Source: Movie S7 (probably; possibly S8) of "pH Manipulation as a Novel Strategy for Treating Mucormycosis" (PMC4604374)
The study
The authors expose spores of Mucorales, the filamentous fungi that cause mucormycosis, to acetic acid and other acids in culture medium, and test what these do to germination, growth, survival and intracellular pH.

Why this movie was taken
It appears to belong to the set (Movies S6 to S9) in which spores that had already germinated were filmed at different acetic acid concentrations, because in patients spores may germinate before treatment starts. The file has no descriptive caption, so the exact concentration, whether this is an untreated control, the species (probably Rhizopus microsporus) and the medium are unsure. It is a single transmitted-light panel with no fluorescent marker, taken on a Nikon Eclipse Ti with a 20× long-working-distance objective. The printed clock runs from 0 to 1080 min (18 h) over 217 frames, about 5 min apart. No scale bar is seen in the frames checked.

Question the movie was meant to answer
Do already germinated spores grow further under this condition over 18 h, and if so, when and how much?

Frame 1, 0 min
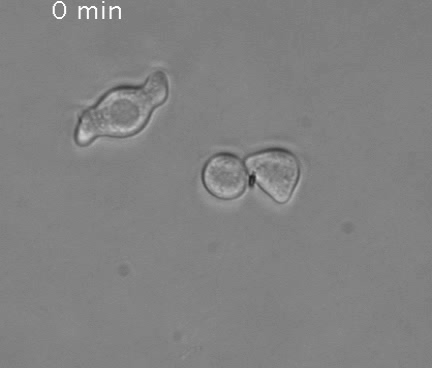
These are Mucorales sporangiospores caught as they turn into hyphae. In this group, a dormant spore takes up water and swells evenly while its metabolism restarts. Growth then becomes polarised: secretory vesicles carry membrane and wall-building enzymes for chitin and chitosan to one site, and turgor pushes the softened wall out as a germ tube, which normally elongates into a largely non-septate hypha.

The three cells here are at different stages. The most advanced has two short, blunt germ tubes at opposite ends of its swollen body. The smooth round zone in its centre is probably a large vacuole, surrounded by granular cytoplasm that extends into both tubes. Its neighbour in the pair is drawn out into corners, probably germ tubes just emerging, while the round cell is swollen but shows no outgrowth. All three have smooth, taut outlines and full contents, so they look intact, though one frame cannot show whether they are growing.

The experiment asks whether such committed cells can continue. Undissociated acetic acid crosses membranes and releases protons in the more neutral cytosol, so a cell must spend ATP pumping them out, which could starve tip growth. Whether acid is present here, and how much, is uncertain.

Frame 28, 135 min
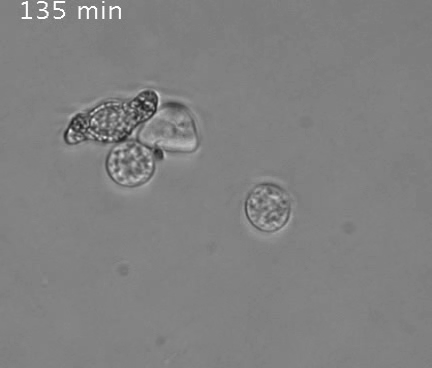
Growth has stopped in every cell here, and their interiors are changing one after another. Neither germ tube of the advanced germling has lengthened, the angular cell's corners have not become tubes, and the round spore has barely changed size; the cells only drifted together, and another spore drifted in.

The round spore turns coarsely granular by 20 min but stays full and round, so it may be arrested rather than dead. The germling fares worse. Between 55 and 60 min its central vacuole vanishes and its cytoplasm clumps, and by 70 min its protoplast has pulled away from the wall, suggesting lost turgor, without which a tip cannot extend. The angular cell fills with granules and vacuoles until about 95 min. A large round vacuole-like body then stands out at 100-110 min and is gone by 120 min, leaving a smooth, pale interior. Its outline stays taut throughout, so vacuoles fusing and reorganising fits better than lysis.

This argues against an untreated control: in two companion films of germinated spores from the same paper, tubes lengthen clearly within the first hour, while in a third nothing grows. Acid-driven cytosolic acidification could arrest growth and disrupt vacuoles, but nothing here reports pH.

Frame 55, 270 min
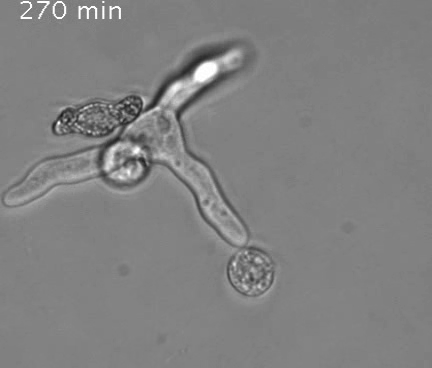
The angular cell resumes growth and becomes a three-armed germling, which only a living cell with turgor and directed secretion could do. Its earlier clearing was therefore a survivable reorganisation of vacuoles and cytoplasm.

Its corners sharpen by 160 min, two tips project by 180 min, and a third tube emerges beneath the round spore by 190 min, while that spore rises out of focus, probably lifted by the growing cell under it. All three tubes then elongate. The lower one extends about twice as fast after 225 min as before; the upper one climbs out of focus. Small vacuole-like bodies in the cell body seem to merge into one by 250 min, perhaps helping fill the expanding volume.

The older germling stays shrunken and clumped. Both round spores remain granular without tubes but keep their size, so they may be arrested rather than dead. One cell of four growing suggests stress that is not uniformly lethal. If acid is present, the survivor may have had more ATP or proton-pumping capacity to restore its cytosolic pH; that is a guess. In a spoilage yeast, growth in weak acid likewise comes from a resistant minority of cells (PMC4058750).

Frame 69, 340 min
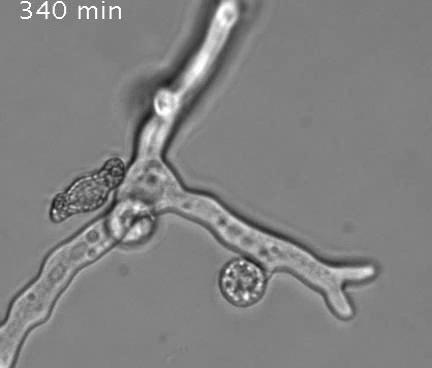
The surviving germling is now becoming a branching hypha. Its lower arm roughly doubles in length, sliding past the round spore. Between 315 and 330 min its blunt tip stops extending as one point and forks, and both narrower daughter tips keep lengthening. Apical forking is thought to occur when vesicle delivery outstrips what one growth site can use, so the polarity machinery splits in two; in Mucorales, vesicles typically gather in an apical crescent. The other arms extend out of view, and the whole cell shifts and pivots, probably pushed by its own growing arms.

A vacuole in the body swells until 300 min, then abruptly gives way to smaller ones by 305-310 min, while more vacuole-like bodies appear along the arms. They probably fill older regions as cytoplasm moves toward the tips. The upper arm's bright, rounding bulge may be a branch growing out of the focal plane.

The shrunken germling only gets carried along, and both spores remain tubeless. Any acid present no longer blocks growth in this cell.

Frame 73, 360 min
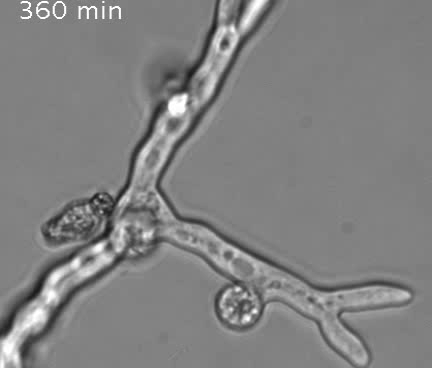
Both daughter tips of the fork keep building wall, and each branch roughly doubles in length in 20 min. The arm behind them hardly lengthens, which is the signature of apical growth: new membrane and chitin-rich wall are added only at the tips, while the older wall has probably stiffened. Neither tip dominates, so both are probably receiving enough vesicles.

In the cell body, small vacuoles give way to one large compartment by 350 min, and a larger oval one appears in the forked arm by 360 min. Vacuole fusion is likely and would fill older regions cheaply.

Around 355 min the hypha tips like a see-saw, probably levered by its growing arms: the upper arm comes into focus as the opposite arm leaves it. The upper arm proves to be vacuolated and seems to divide farther out. Its bright bulge persists on one side, which supports a branch pointing out of plane.

The shrunken germling looks shorter mainly because it is tilted along with the hypha. Both spores remain tubeless.

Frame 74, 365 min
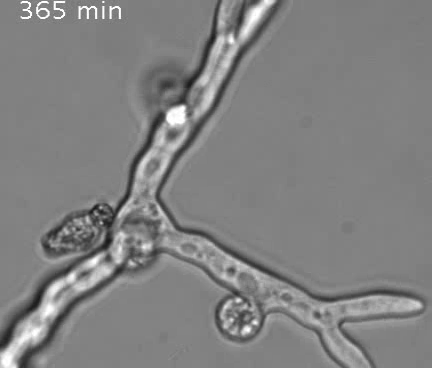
The branched hypha is still feeding at least one of its two new tips. Relative to the fork, the fully visible daughter branch gains about an eighth of its length in 5 min, roughly a fifth of a spore's width, and keeps the same taper, so its growth site appears stable. The other branch now runs out of view, and its growth cannot be measured.

Vacuoles in the forked arm move tipward while its wall, the fork and the adjoining spore keep their relative positions. The large oval vacuole advances about two thirds as far as the tip does, and a small dark one nearer the fork seems to move a similar distance, so the contents are probably advancing through a fixed tube. Pressure-driven bulk flow could explain this, as could motor transport along the cytoskeleton; in another filamentous fungus, tipward streaming from older regions goes with fast extension (PMC12069525). Either would let older cytoplasm supply the growing tips. Vacuoles near the body in the upper arm hardly move, so the flow may be uneven between arms.

The shrunken germling and both round spores show no growth or recovery.

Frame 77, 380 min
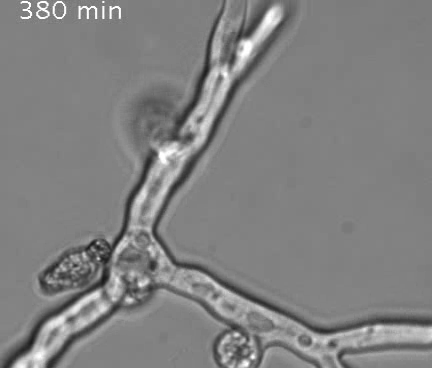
The surviving hypha is now extending along several branches. Measured from its fork, the fully visible daughter tip gains about 15% in 10 min; by 380 min that branch leaves view still at full width, without its earlier taper, so its tip has clearly kept going. The bright bulge on the upper arm spreads and the blurred shadow beside it widens, strengthening the case for a side branch lengthening out of the focal plane. The nearby upper-arm branch changes much less, though its tilt could hide growth.

Vacuoles in the forked arm again move tipward relative to the fork, and small ones now enter the daughter branch, consistent with older cytoplasm supplying that tip. Near the top of the body, a cluster of small vacuoles gives way to one round vacuole, probably by fusion.

The whole hypha slides backward from its upper arm, perhaps because growing branches push against something. It carries along the shrunken germling and both spores, which still show no recovery.

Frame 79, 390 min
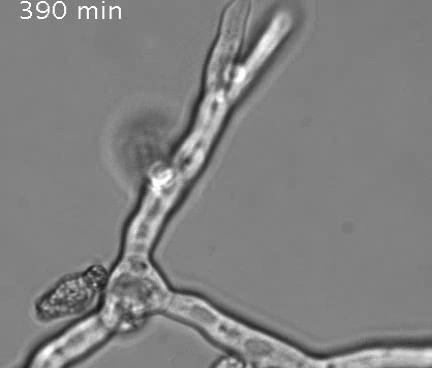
The hypha now shows tip growth in an upper-arm branch that I could not confirm before. From its base to its rounded end, this branch gains roughly a fifth of its length in 10 min, while the arm between it and the cell body barely changes. That fits wall addition at the tip and makes whole-arm tilt an unlikely explanation. The blurred shadow beside the bright bulge also spreads farther out, as expected if the out-of-plane branch is still lengthening. The hypha is therefore supplying several tips at once.

Behind them, vacuoles keep reorganising. The round one at the top of the body darkens, then becomes smaller and irregular, and the elongated ones just above it appear as a short chain of smaller bodies, probably through fission or passage through focus. The forked arm's oval vacuole creeps tipward.

The hypha, shrunken germling and spores move together, so stage drift could contribute as well as pushing. The germling and spores show no recovery.

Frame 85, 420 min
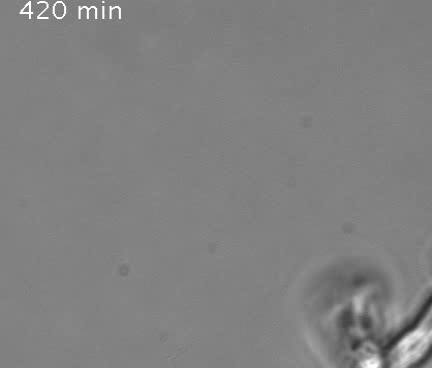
The surviving hypha keeps feeding several growing tips while its own growth probably drives it out of the area being filmed. From 390 to 405 min, the upper arm's out-of-focus branch lengthens by about a third beyond the fork. Its tapered sister, whose tip comes fully into view by 395-400 min, gains about a quarter from 395 to 410 min. The arm behind them keeps its length, so wall is still being added only at the tips.

A new shadow beside the arm near this fork appears by 410 min and enlarges by 415 min, probably another branch emerging out of plane. The tapered branch also acquires a small shoulder, perhaps a new bud. The branch at the bright bulge now shows vacuole-like bodies inside its blur, probably because the hypha is rolling.

The upper arm turns several degrees as the hypha slides away, which simple stage drift would not cause; pushing by unseen branches is likelier. The shrunken germling and spores leave view unrecovered, so their later fate is unknown.

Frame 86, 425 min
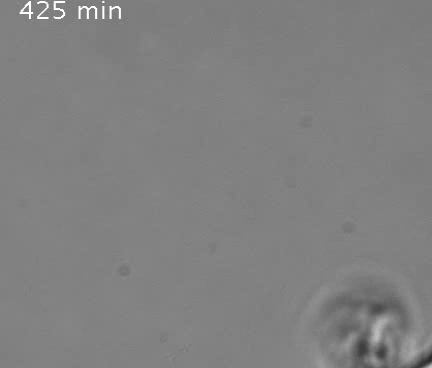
The surviving hypha is still being carried out of the filmed area, and only the out-of-focus branch at the bright bulge and a sliver of the upper arm's wall remain in view. The dark bodies and bright streak inside that branch move together with little rearrangement, so it travels mainly as a unit and its contents show no clear flow in 5 min. Its blurred outer edge moves slightly less than these inner features, so the blur broadens a little. That would fit a branch still adding wall at a tip out of the focal plane, but the inner contrast also strengthens, so rolling or a change of focus could explain it equally well.

Pushing by unseen growing branches remains a likely cause of the movement, though stage drift may contribute. No tip is in focus any more, so the hypha's disappearance says nothing about whether growth is slowing.

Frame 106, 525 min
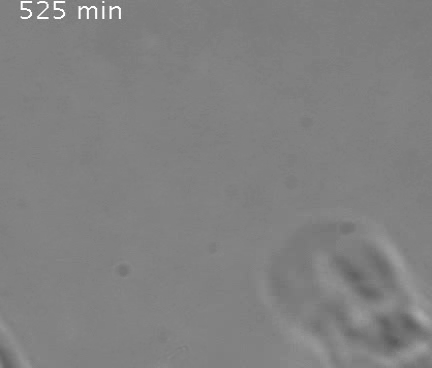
Fungal growth has probably continued out of sight, because broad hyphal shapes occupy the field again by 525 min. By 440 min the known hypha had slid almost entirely out, leaving the blurred cap of its out-of-plane branch. A second blurred cap beside the upper arm's wall is probably the branch suspected near the fork at 410-415 min.

At 525 min a blunt, finger-like lobe extends into the field, with elongated internal streaks running roughly along its axis, and the edge of another probable filament appears at the opposite side. Defocus exaggerates the lobe's width, so it need not be a swollen hypha. The streaks could be elongated vacuoles or several overlapping branches.

These may be branches of the survivor or hyphae from unseen germlings. With no continuous track, tip growth into view cannot be told apart from a whole mycelium drifting or being pushed in. Growth rate and recovery of the failed cells therefore remain unknown.

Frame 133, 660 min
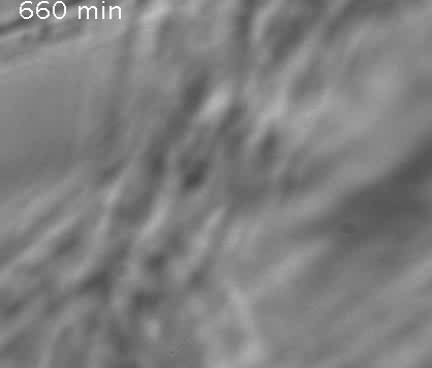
The fungus has become a mycelium, and at least one of its tips is growing fast. By 535-540 min branched hyphae meet at a hub that is carried through the field. At 550-560 min one long hypha shows its tip: measured from a side branch behind it, the leading part lengthens by about two thirds of a swollen spore's width every 5 min, roughly three times the rate of the forked tips at 360-375 min. A refractile, clumped body lying against this hypha keeps its distance from the side branch while the tip moves away from both, so wall is added only near the tip. The side branch barely lengthens from 545 to 555 min. It arises from older wall, unlike the earlier apical fork, and the main tip keeps priority. The clumped body resembles a collapsed germling but cannot be matched to the earlier one.

After 565 min many hyphae overlap at several depths, and the whole mat is carried sideways, reversing course at about 640 min, which steady pushing by growth would not easily produce. One hypha in focus at 615 min has uneven contents, probably vacuoles. By 660 min dense hyphae fill most of the view and no tip can be followed.

This condition therefore allows rapid growth in at least some cells, though whether this network descends from the survivor is unknown.

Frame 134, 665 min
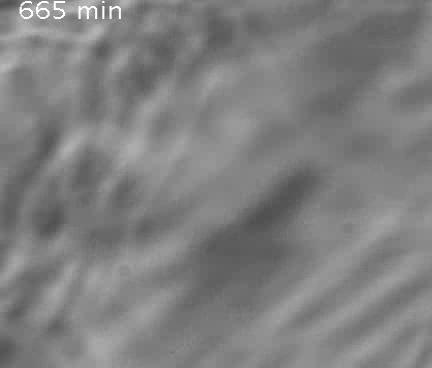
The mycelium moves as one connected mat, with no growth that can be separated from that movement. The clustered dark patches, the bright streaks between hyphae and the broad out-of-focus shadow all travel by nearly the same amount, about a third of the field width in 5 min, keeping their spacing and angle. That is far faster than the tip growth seen earlier, and growth would displace tips relative to older hyphae rather than carry everything along equally. Branching and entanglement probably hold the hyphae together. Pushing by growth elsewhere, currents in the medium or stage drift could supply the force.

The shift brings in several nearly parallel hyphae or hyphal edges. In other fungal colonies, leading hyphae often run side by side as they spread from a common centre, so this may be an outgrowing part of the mat, but no tip is in focus to confirm it. Their appearance is therefore no measure of new growth.

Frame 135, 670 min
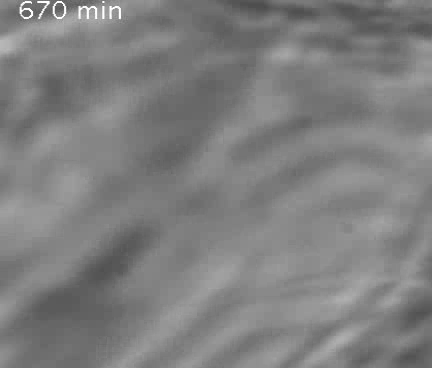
The mycelium keeps sliding as a connected mat, and growth still cannot be separated from that movement. The dark elongated shadow, the broad shadow above it and the nearby parallel streaks all travel by similar amounts, more than a third of the field width in 5 min, and the elongated shadow keeps its length and angle. The mat is therefore being carried along with little rotation or stretching. Pushing by growth elsewhere, currents in the medium and stage drift all remain possible.

The region brought into view holds arched hyphae or hyphal bundles, with finer, sharper filaments running at other angles beyond them. This weakens my suggestion of a simple outgrowing front of side-by-side hyphae; an interwoven part of the mat fits better. The arches could have formed as tips changed direction while growing, or as flexible hyphae bent when crowded. No tip can be followed, so this new material reflects transport and shows nothing about growth rate.

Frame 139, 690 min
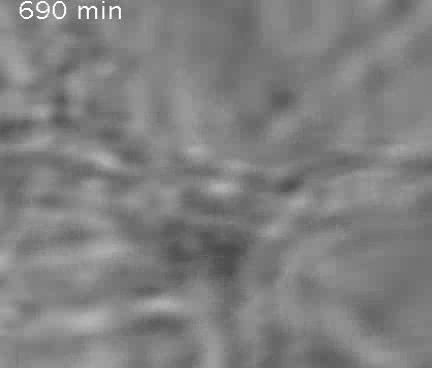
The mycelium keeps travelling as one connected mat, now bringing denser parts of the network into view. A crossing of hyphae with a curved, double-lined strand below it keeps its form from 675 to 685 min. From 685 to 690 min a dark cluster, a nearby bright streak and a small dark body some distance away all move by nearly the same amount. The mat advances about a third of the field width every 5 min, with only slight slowing and little rotation. Such even movement fits steady transport, perhaps stage drift or medium flow, at least as well as pushing by growth, which I would expect to be less uniform.

By 690 min, hyphae run outward in several directions from the dark cluster. This could be a branching centre, perhaps around older germlings, or simply many hyphae overlapping at different depths; no spore body is recognisable. Its density records earlier growth and branching, but with no tip to follow, current growth cannot be measured.

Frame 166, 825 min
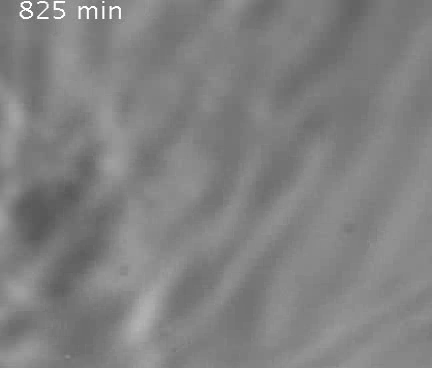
The mycelium is carried past, then slows, stops and swings back, so its movement is neither steady nor one-way. Its density varies from place to place: tangled hyphae at 710 min, a nearly open gap beside a bundle of parallel hyphae at 735 min, then crowded filaments again by 760 min. The gap therefore reflects which part of the mat was passing, not hyphal loss. By 780 min hyphae seem to converge on a small dark cluster, possibly an older branching centre.

From 790 to 795 min the mat moves more than half the field's width. It then slows, almost halts at 810-815 min and returns over the next 10 min, bringing a dark patch that had left view almost back to its 800 min position. Outward growth would not reverse like this, so medium currents, stage movement or an elastic, entangled mat recoiling are better explanations; the frames do not separate them.

A ringed body at 710 min could be an out-of-focus spore or a hypha seen end-on. The hyphae look softer while a sparser region is in view and firmer again by 825 min as the denser part returns. No growing tip can be followed, so sharpness says nothing about viability or growth.

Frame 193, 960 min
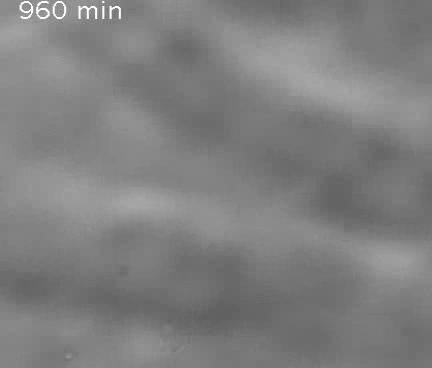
The mycelium keeps shifting as one connected mat, and the direction keeps changing. It carries on sideways until about 850 min, moves at right angles to that for some 10 min, then drifts back from about 875 min by roughly a tenth to a third of the field's width every 5 min, before almost halting at 955-960 min. Hyphae fanning out from a bright convergence at 850 min, and a sharp junction seen from 885 to 900 min, keep their form while they travel, so these are stable structures of the network.

Structures keep nearly the same angle from one view to the next, so the two sets of nearly parallel hyphae lying at steep angles to each other at 915 min belong to different parts of the mat and do not result from its rotation. They suggest that branches from several sites have grown across one another into an interwoven network.

By 960 min only broad, soft bands remain, probably hyphae well out of the focal plane. The mat may have thickened or lifted; submerged fungi often grow toward better-oxygenated medium, but nothing here tests that. Neither tip growth nor lysis can be seen, so the mycelium's present growth and viability remain unknown.

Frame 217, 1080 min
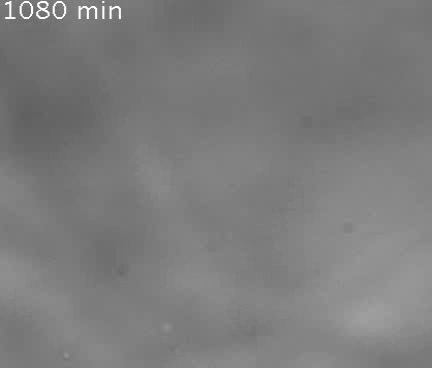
The mycelium remains a mobile, overlapping mat to the end, with no sign of fragmentation, though its viability cannot be judged. From 960 to 1000 min its broad, blurred bands sway back and forth and steepen by small steps, so this part of the mat is probably turning slightly as well as sliding. Crossing hyphae at 1020 min, steep parallel bands at 1040 min and an arched one at 1060 min then show an interwoven network passing by. Only faint bands remain at 1080 min; such a rapid loss of contrast fits hyphae leaving focus better than mass lysis.

Over 18 h, at least one germinated cell resumed polarised growth after a lag of roughly 2.5 h and branched repeatedly. A mycelium of uncertain parentage followed, with one tip growing fast at 550-560 min. This condition therefore delayed growth in that cell without blocking it permanently. Companion films of germinated spores show growth without a lag in two cases and no growth in a third, so this one looks like an intermediate, partly inhibitory condition, although none of the films is labelled with its acid concentration. Late growth rate remains unknown.

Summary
Germinated Mucorales spores grow by adding membrane and wall at polarised tips, driven by turgor and, from other work, vesicle delivery. At 0 min, one germling has two short tubes, one cell is angular and another is round. None elongates by 135 min. The older germling's vacuole vanishes and its contents clump at 55-60 min, then shrink from its wall by 70 min; the round spore and a later arrival are granular but keep their size. All three remain unrecovered until they leave view around 390-410 min.

The angular cell stays granular until about 95 min, forms a large round vacuole-like body at 100-110 min, then clears. It sharpens its corners by 160 min and has three tubes by 190 min. Extension roughly doubles in rate after 225 min. One tip forks at 315-330 min, and both daughter branches roughly double in length from 340 to 360 min while the older arm hardly lengthens. Vacuoles fuse and move tipward behind them, probably filling older regions. The hypha leaves view around 425-440 min. Hyphae reappear by 525 min, and one tip extends about two thirds of a spore's width per 5 min at 550-560 min, some three times faster than the forked tips. An overlapping mycelium fills most of the view by 660 min and is carried about, with reversals, until 1080 min.

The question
The movie answers largely yes, after a delay. The angular cell starts new tubes at 160-190 min, and frames from 225 to 410 min show elongation and repeated branching. Growth is uneven, because the more advanced germling fails and both round spores, not clearly germinated, form no tubes while visible. A hypha of unknown parentage is growing fast at 550-560 min, and a dense network follows, but mat movement and defocus prevent later rate measurements, so the final frames cannot show whether growth continued to 18 h. In companion films, germlings at similar stages grow from the first hour in two cases and never in a third. The lag here is therefore not what every germling does, and an intermediate inhibitory acid level fits, but the films carry no concentration labels, so this remains an inference.

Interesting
First, the least elongated germinating cell survived while the germling with longer tubes collapsed. Extended tips may be more vulnerable, or that germling was already damaged. The contrast is clear, but with one cell each the explanation is a guess. Scoring many cells by starting tube length, with viability and pH reporters, would test it.

Second, the survivor's granular interior passed through a large-vacuole stage at 100-110 min and cleared before regrowth. This could be vacuole remodelling that restores pH or turgor; yeast without the vacuolar proton pump adapts more slowly to acetic acid (PMC8472237). The sequence is clear; the link is speculative. A vacuole dye with a cytosolic pH sensor, and inhibition of that pump, could test whether clearing is needed for regrowth.

Third, vacuoles advanced toward the tips while the wall, fork and attached spore kept their relative positions (360-380 min), at about two thirds of the tip's speed. I am fairly confident of the movement, but not of its cause. Tracking vacuoles and inert particles during osmotic shifts or cytoskeletal inhibition could separate bulk flow from motor transport.

